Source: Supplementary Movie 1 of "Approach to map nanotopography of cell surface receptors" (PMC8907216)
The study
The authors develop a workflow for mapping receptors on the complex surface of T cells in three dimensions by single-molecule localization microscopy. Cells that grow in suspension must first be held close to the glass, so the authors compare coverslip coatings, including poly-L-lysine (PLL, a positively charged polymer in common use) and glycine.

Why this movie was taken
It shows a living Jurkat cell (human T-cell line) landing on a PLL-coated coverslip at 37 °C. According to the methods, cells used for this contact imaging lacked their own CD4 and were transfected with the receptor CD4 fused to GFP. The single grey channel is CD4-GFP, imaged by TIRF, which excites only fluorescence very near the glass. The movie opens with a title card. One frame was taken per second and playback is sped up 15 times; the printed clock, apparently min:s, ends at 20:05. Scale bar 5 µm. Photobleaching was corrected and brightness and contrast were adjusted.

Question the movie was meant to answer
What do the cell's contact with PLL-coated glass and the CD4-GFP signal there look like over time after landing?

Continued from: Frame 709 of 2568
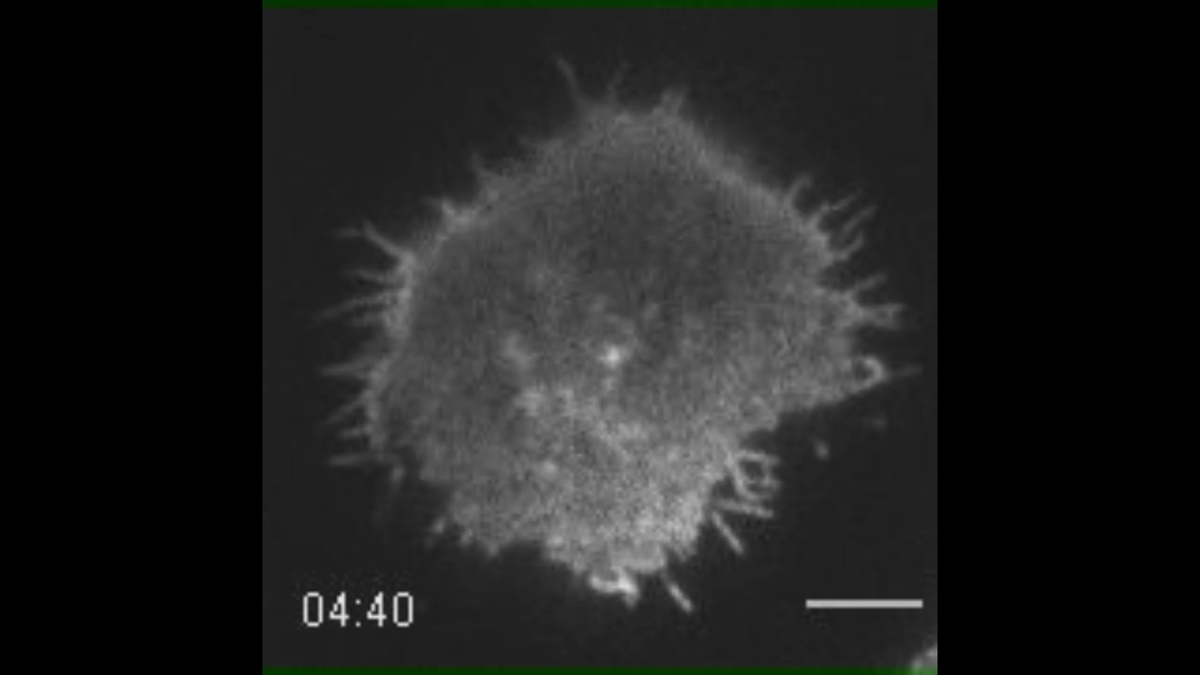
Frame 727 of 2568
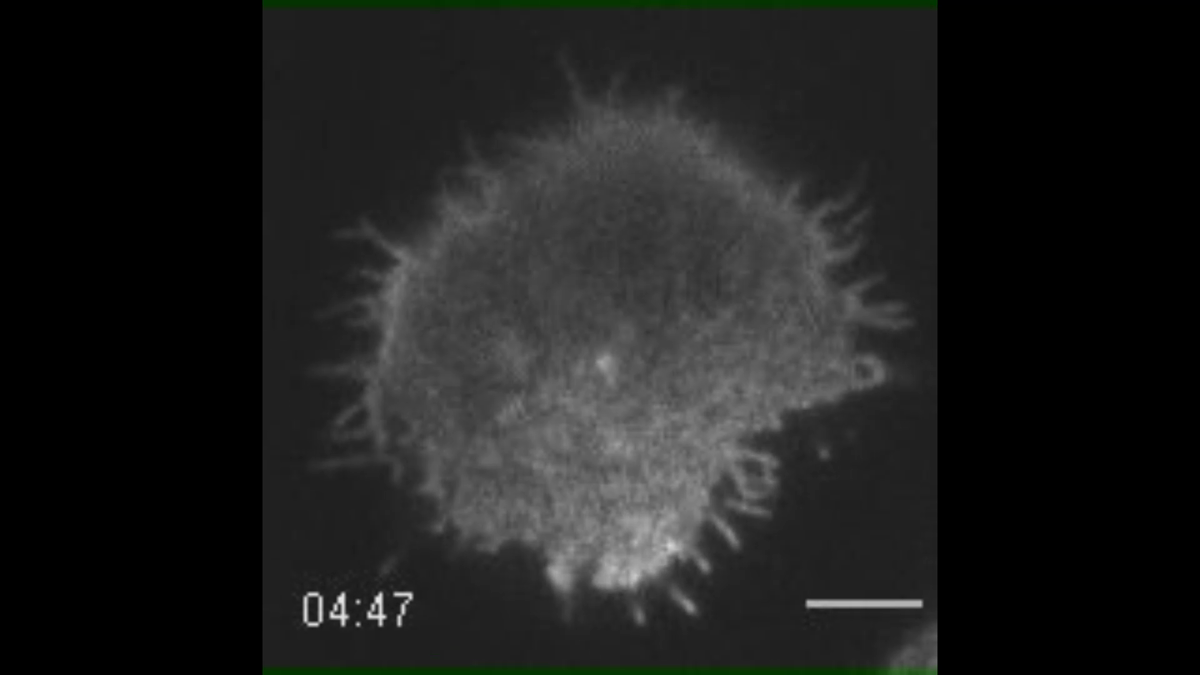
The T cell is remodelling one end of its footprint while the rest stays almost still, so protrusion and retraction are controlled locally. At that end, a bright, hooked CD4-GFP rim at 04:40 gives way by 04:45 to a bright patch behind the margin, and by 04:47 a dark cleft separates the patch from a small lobe about 2 µm along the margin, which reaches about 1 µm past its local edge. A ruffle folding back or settling onto the glass would explain the patch by stacking two membrane layers within TIRF range; local CD4 clustering is less likely but not excluded.

A short fibre appears below the patch by 04:45 and is left as a detached-looking spot by 04:47 with its tip in the same place, while an older rod beside it hardly moves. The link to the cell may have risen above the evanescent field rather than broken, with PLL still holding the tip. On the next flank, the margin draws in by up to about 1 µm between fibres, consistent with tension.

Most central CD4-GFP spots fade, but one persists nearly in place, so not all these structures are mobile.

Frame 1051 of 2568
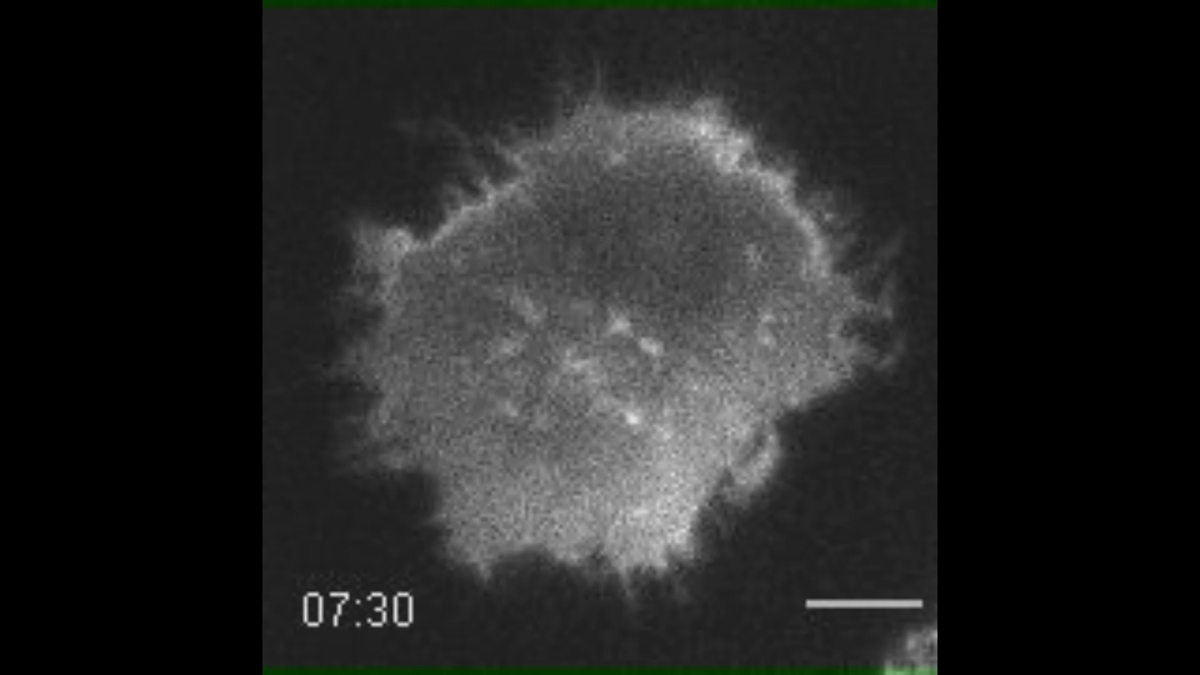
The T cell holds its roughly 20 µm footprint for almost three minutes while its margin keeps turning over, so spreading has reached a plateau with local protrusion and retraction in balance. Off one end a filopodium-like fibre lands tip first: an isolated spot about 5 µm out appears at 05:40, its shaft lights up toward the cell, and by 05:47 it reaches the margin. The tip then holds nearly still until about 06:15, when the base fades first, and the fibre is gone by 06:25. A protrusion tilting down onto PLL and later lifting explains this better than growth along the glass. Short rods nearby hold position for tens of seconds before rearranging, and a straight fibre about 4 µm long on another flank barely changes for over a minute, so pinned tethers and mobile filopodia coexist.

Looped fibres on a third flank are clear until about 07:05. From 07:10 the whole fringe blurs, so the thick loop and the bright, broad edges at 07:30 may be the same structures seen at a higher focus, though ruffles could contribute.

Several CD4-GFP spots gather around, but mostly outside, a persistently dim zone about 8 µm across. The nucleus might exclude vesicles there, though raised membrane is possible.

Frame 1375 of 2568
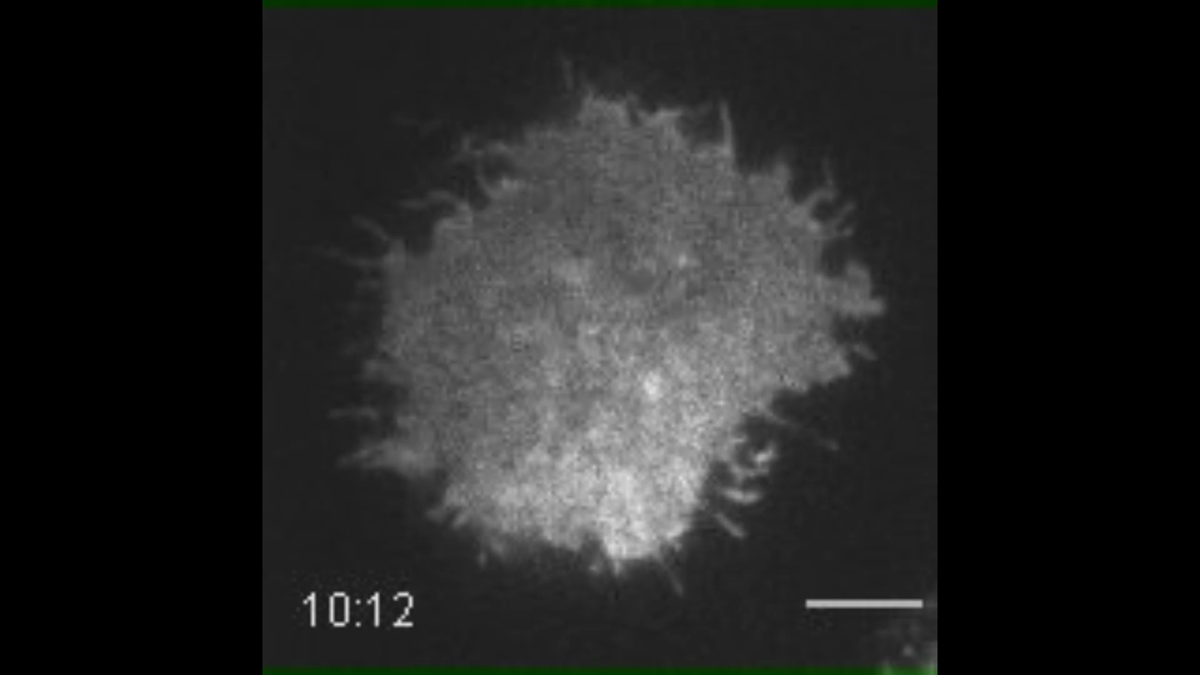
The T cell keeps its roughly 20 µm span, now fringed nearly all round by fibres, with no net retraction. The whole outline steps inward by about 0.5–1 µm between 07:30 and 07:45, but it does so all round as the fibres come back into focus and the interior brightens, so most of this is optical. From 07:45 to 10:12 contact area stays constant within about 3%, with local changes of 1 µm or less: protrusion and withdrawal balance. The fibres are mixed: a fan about 2 µm long is prominent at one end at 08:50 but largely gone by 09:17, fitting filopodial turnover, whereas a cluster on the neighbouring flank reshapes but persists.

The dim zone vanishes by 07:57 as fibres sharpen and a neighbouring cell dims. A return to lower focus or shallower illumination explains this best, so the zone was probably a nuclear shadow rather than a gap in contact.

Most CD4-GFP spots vanish then too, but from about 09:35 to 10:12 several are visible alongside fairly sharp fibres, suggesting vesicles approaching the membrane, although small folds remain possible.

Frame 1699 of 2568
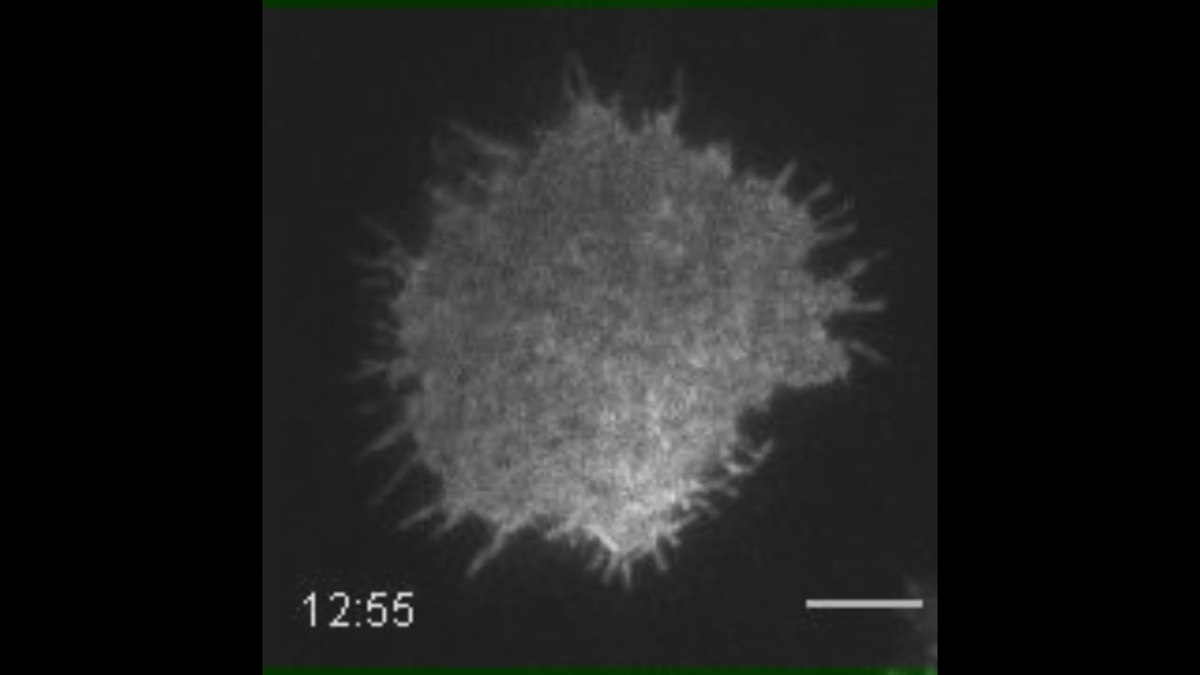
The T cell nearly holds its plateau, its contact area falling only about 4–5%, while its margin becomes a fringe of slender, mostly radial fibres, with at least two origins. At one corner, a ragged lobe thins and draws back by 11:32, leaving fibres. One still ends near the lobe's old tip at 12:55, fitting a retraction fibre held by PLL. At the end with the brightest CD4-GFP, fibres instead lengthen to about 3 µm by 11:05, gather into thick bundles by 11:32, and lie at changed angles by 12:00. A rod lies almost parallel to the margin at 12:27, and short spikes dominate by 12:55. This turnover favours mobile filopodia, presumably actin-based.

The flank across from that corner withdraws by only about 0.5 µm, while a stretch near the end opposite the brightest signal gains about 1 µm, so local tension and protrusion still roughly balance.

Most central CD4-GFP spots fade while fibres stay sharp, fitting vesicles leaving the evanescent field or fusing; fixed folds fit less well. The brighter end could mean closer membrane, more CD4 or uneven illumination.

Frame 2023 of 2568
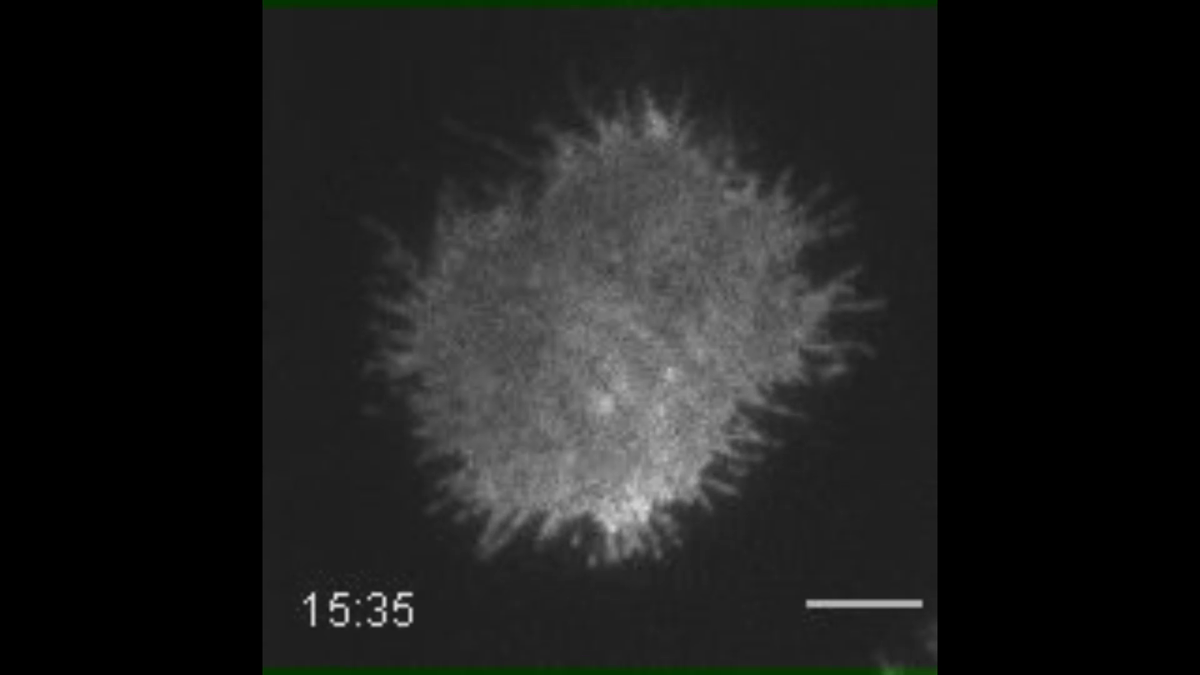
The T cell shifts from plateau toward slow net retraction. Its continuous contact narrows from about 18–19 to 17 µm in mean width, about two-thirds of the area loss coming after 14:15, while the surrounding fringe grows denser. The flank beside the end opposite the brightest CD4-GFP recedes most, by about 2.5 µm in all, and folds into a notch, whereas that end itself hardly moves. A blunt lobe on the other flank recedes by about 1–1.5 µm and thins into fibres by about 15:10. Cortical tension is probably now slightly outpacing protrusion.

Several fibres, including a long thin one beyond the notch and one past the lobe, keep their positions for over two minutes as the margin recedes, fitting retraction fibres pinned by PLL. Around the bright end, however, fibres are replaced between 12:55 and 14:15 by a closely spaced row 1–2 µm long. It keeps reshaping, so renewed filopodia and newly exposed tethers probably both contribute.

Central CD4-GFP spots reappear: one around 13:55–14:25, and two clear ones by 15:35 while fibres are sharp. Vesicles returning to the membrane remain the best fit, though small folds are not excluded.

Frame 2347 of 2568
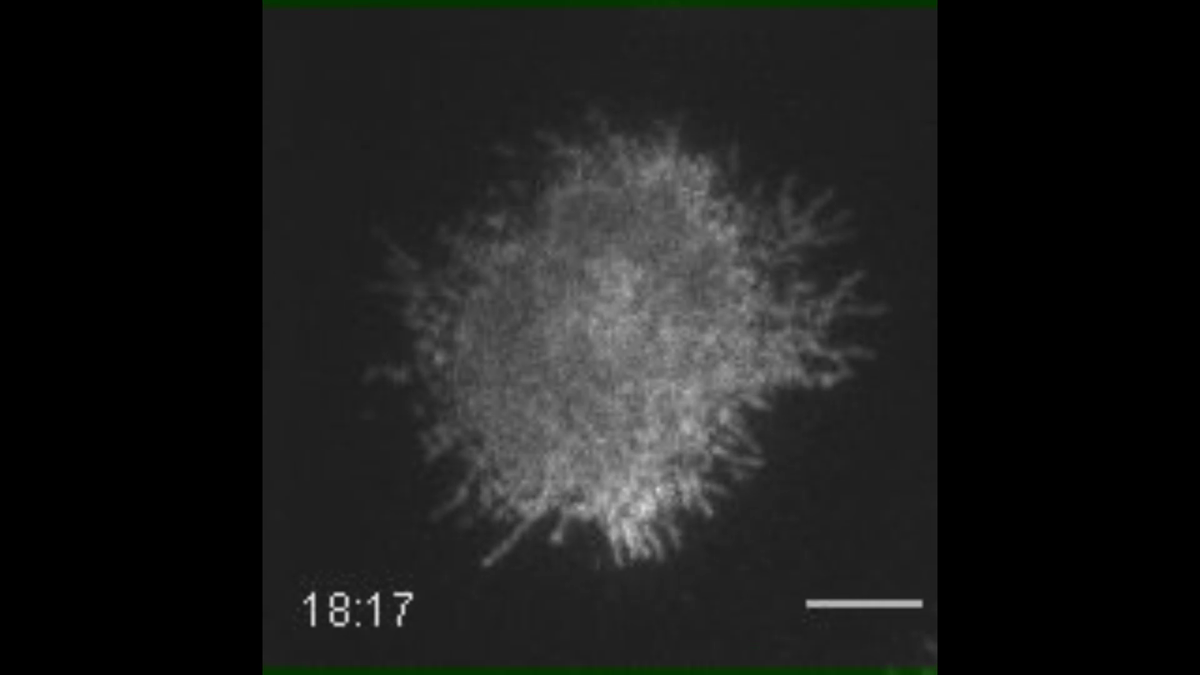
The T cell's retraction is now clear: its continuous contact shrinks from about 17 to 15 µm in mean width, losing about a fifth of its area, and cortical contraction is probably outpacing protrusion. The flank that draws in most recedes about 2.5 µm over nearly three minutes, far slower than the landing. Many fibre tips there, and the long fibre beside the brightest CD4-GFP end, stay within about 0.2 µm as the margin leaves them. This strongly favours PLL-pinned retraction fibres over filopodial growth. Old contact breaks into a branched, spotted fringe, as if membrane peels away between the strongest attachments.

From about 16:10, an arched bright rim bounds a slightly dimmer area at the end opposite the brightest signal, with fibres beyond it. A similar rim extends along the neighbouring flanks at 17:12–17:37, when the fibres on the glass blur, so it probably outlines the cell body standing above its thinning fringe, rather than membrane lifting inside the arch.

Central CD4-GFP spots are clear at 16:30 beside sharp fibres, fitting vesicles close to the membrane, and again from 17:05 to 17:25, when fibres are soft and a higher focus could have revealed structures above the glass. They mostly vanish by 17:50.

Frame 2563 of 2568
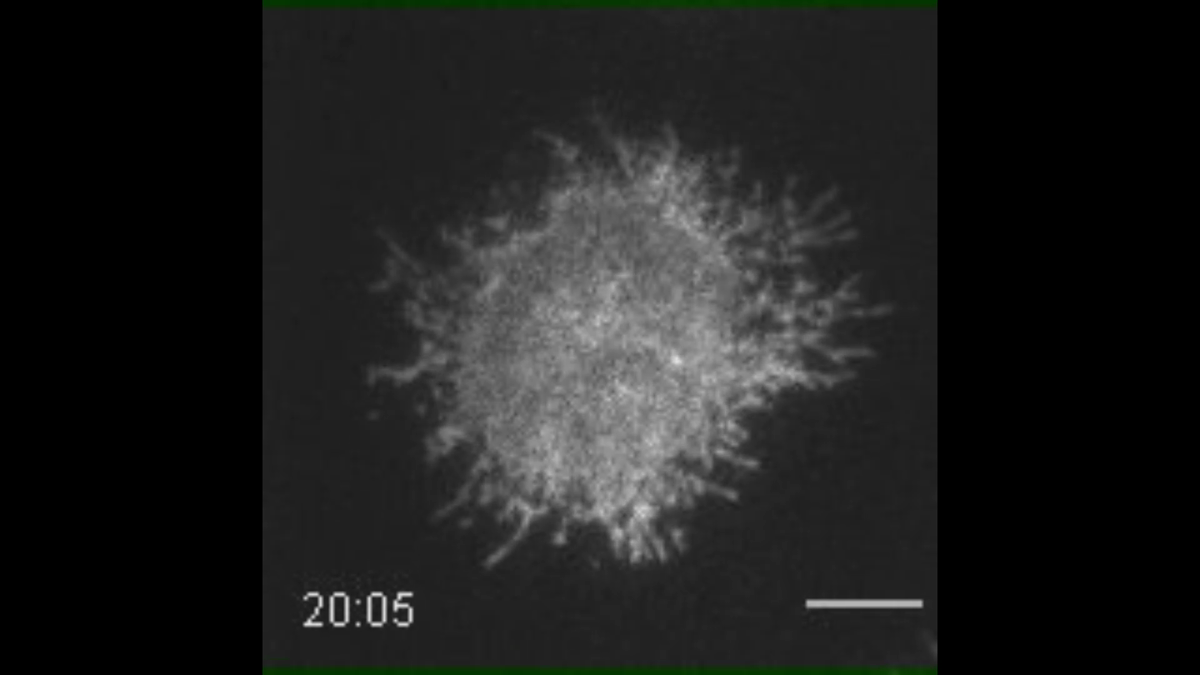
The T cell ends still retracting, but more slowly: its continuous contact loses only about 10% of its area, ending near 14 µm in mean width and about 12 µm at its narrowest, while the tethered fringe still spans roughly 20 µm. Along the flank with the longest fibres, the margin recedes by about 1 µm and dark gaps open behind tips that move less than about 0.2 µm. The long fibre near the brightest end also stays put. Cortical tension is probably peeling membrane from between PLL-held attachments.

The arched rim at the opposite end now lies close to the new margin, and membrane beyond it has thinned into fibres while the area inside stays lit, as expected if the arch marks the emerging edge of the cell body.

A diffuse central CD4-GFP patch reshapes, then weakens, and one compact spot is clear at 20:05 beside sharp fibres, fitting a vesicle near the membrane or a small fold.

On PLL, this cell thus collapsed, spread, held a restless plateau and partly withdrew, so its contact surface never became static.

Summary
PLL offers the T cell charge rather than a ligand, yet the cell answers with fast adhesion and then lasting edge dynamics. At 00:00 only a small patch and a few spots lie within TIRF range. By 00:30 the underside has collapsed into a contact about 15 µm long, probably by electrostatic zippering of folded membrane. From about 00:55 to 01:45 the contact widens to roughly 20 µm. Lobes advance near 0.1 µm/s, sometimes touching down ahead of a cleft that later fills (01:15), which fits actin-driven protrusion. Area rises about 10% more by 02:50.

The footprint then holds near 19–20 µm until about 12:00 while lobes, filopodia and tethers turn over. It shrinks slowly at first and faster after 14:15, losing about 40% of its area to end near 14 µm in mean width at 20:05, with a fringe still about 20 µm across. Cortical tension probably pulls the margin inward while PLL holds the fibre tips. Actin and myosin are unlabelled, so these mechanisms are inferred.

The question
The movie answers partly. It clearly shows that this cell does not stay perched on microvillar tips: contact grows from a patch (00:00) to a broad sheet within 30 s, spreads with clefts (01:15), stays restless at about 20 µm (04:15, 10:12) and partly withdraws into a fibrous fringe (20:05). CD4-GFP fills the contact fairly continuously, with changing rims, fibres and central spots rather than a stable pattern of separate tips. The cell in the paper's glycine movie differs: its contact grows more slowly, peaks near 110 rather than 290 µm², and stays speckled for most of the recording.

The movie cannot separate membrane height from receptor density. From about 04:00 to 07:35 the interior is dimmer and spots and rim stand out, beginning and ending within about 15 s, which is probably a change in optical depth. Bleaching correction and contrast adjustment further limit brightness comparisons. One cell per surface cannot show how typical this is.

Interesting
1. Late retraction leaves fibre tips in place, many within 0.2 µm, while the margin recedes (14:15–20:05). PLL may hold tethers more firmly than the sheet between them. I am fairly sure of the pinning, less of its cause. Inhibiting myosin or ROCK and varying PLL density, with F-actin labelled, would separate tension from adhesion.

2. Spreading seems to have two phases: collapse within 30 s, then slower lobes that land ahead of clefts. On peptide–MHC surfaces Jurkat cells spread only after a lag of about 2 min (PMC4657482), so the collapse here probably does not need receptor signalling. I am confident in the timing, moderately in the mechanism. Landing cells with latrunculin or an Arp2/3 inhibitor, imaged by TIRF plus fast 3D microscopy, would test it.

3. Central CD4-GFP spots come and go. They are clearest from 04:00 to 07:30, when the optical depth probably differed, but some appear beside sharp fibres (15:35, 16:30). They may be endosomes near the membrane; folds and focus shifts remain possible, so confidence is low to moderate. Rab5 or Rab11 markers, a separate membrane dye and focus lock would decide.

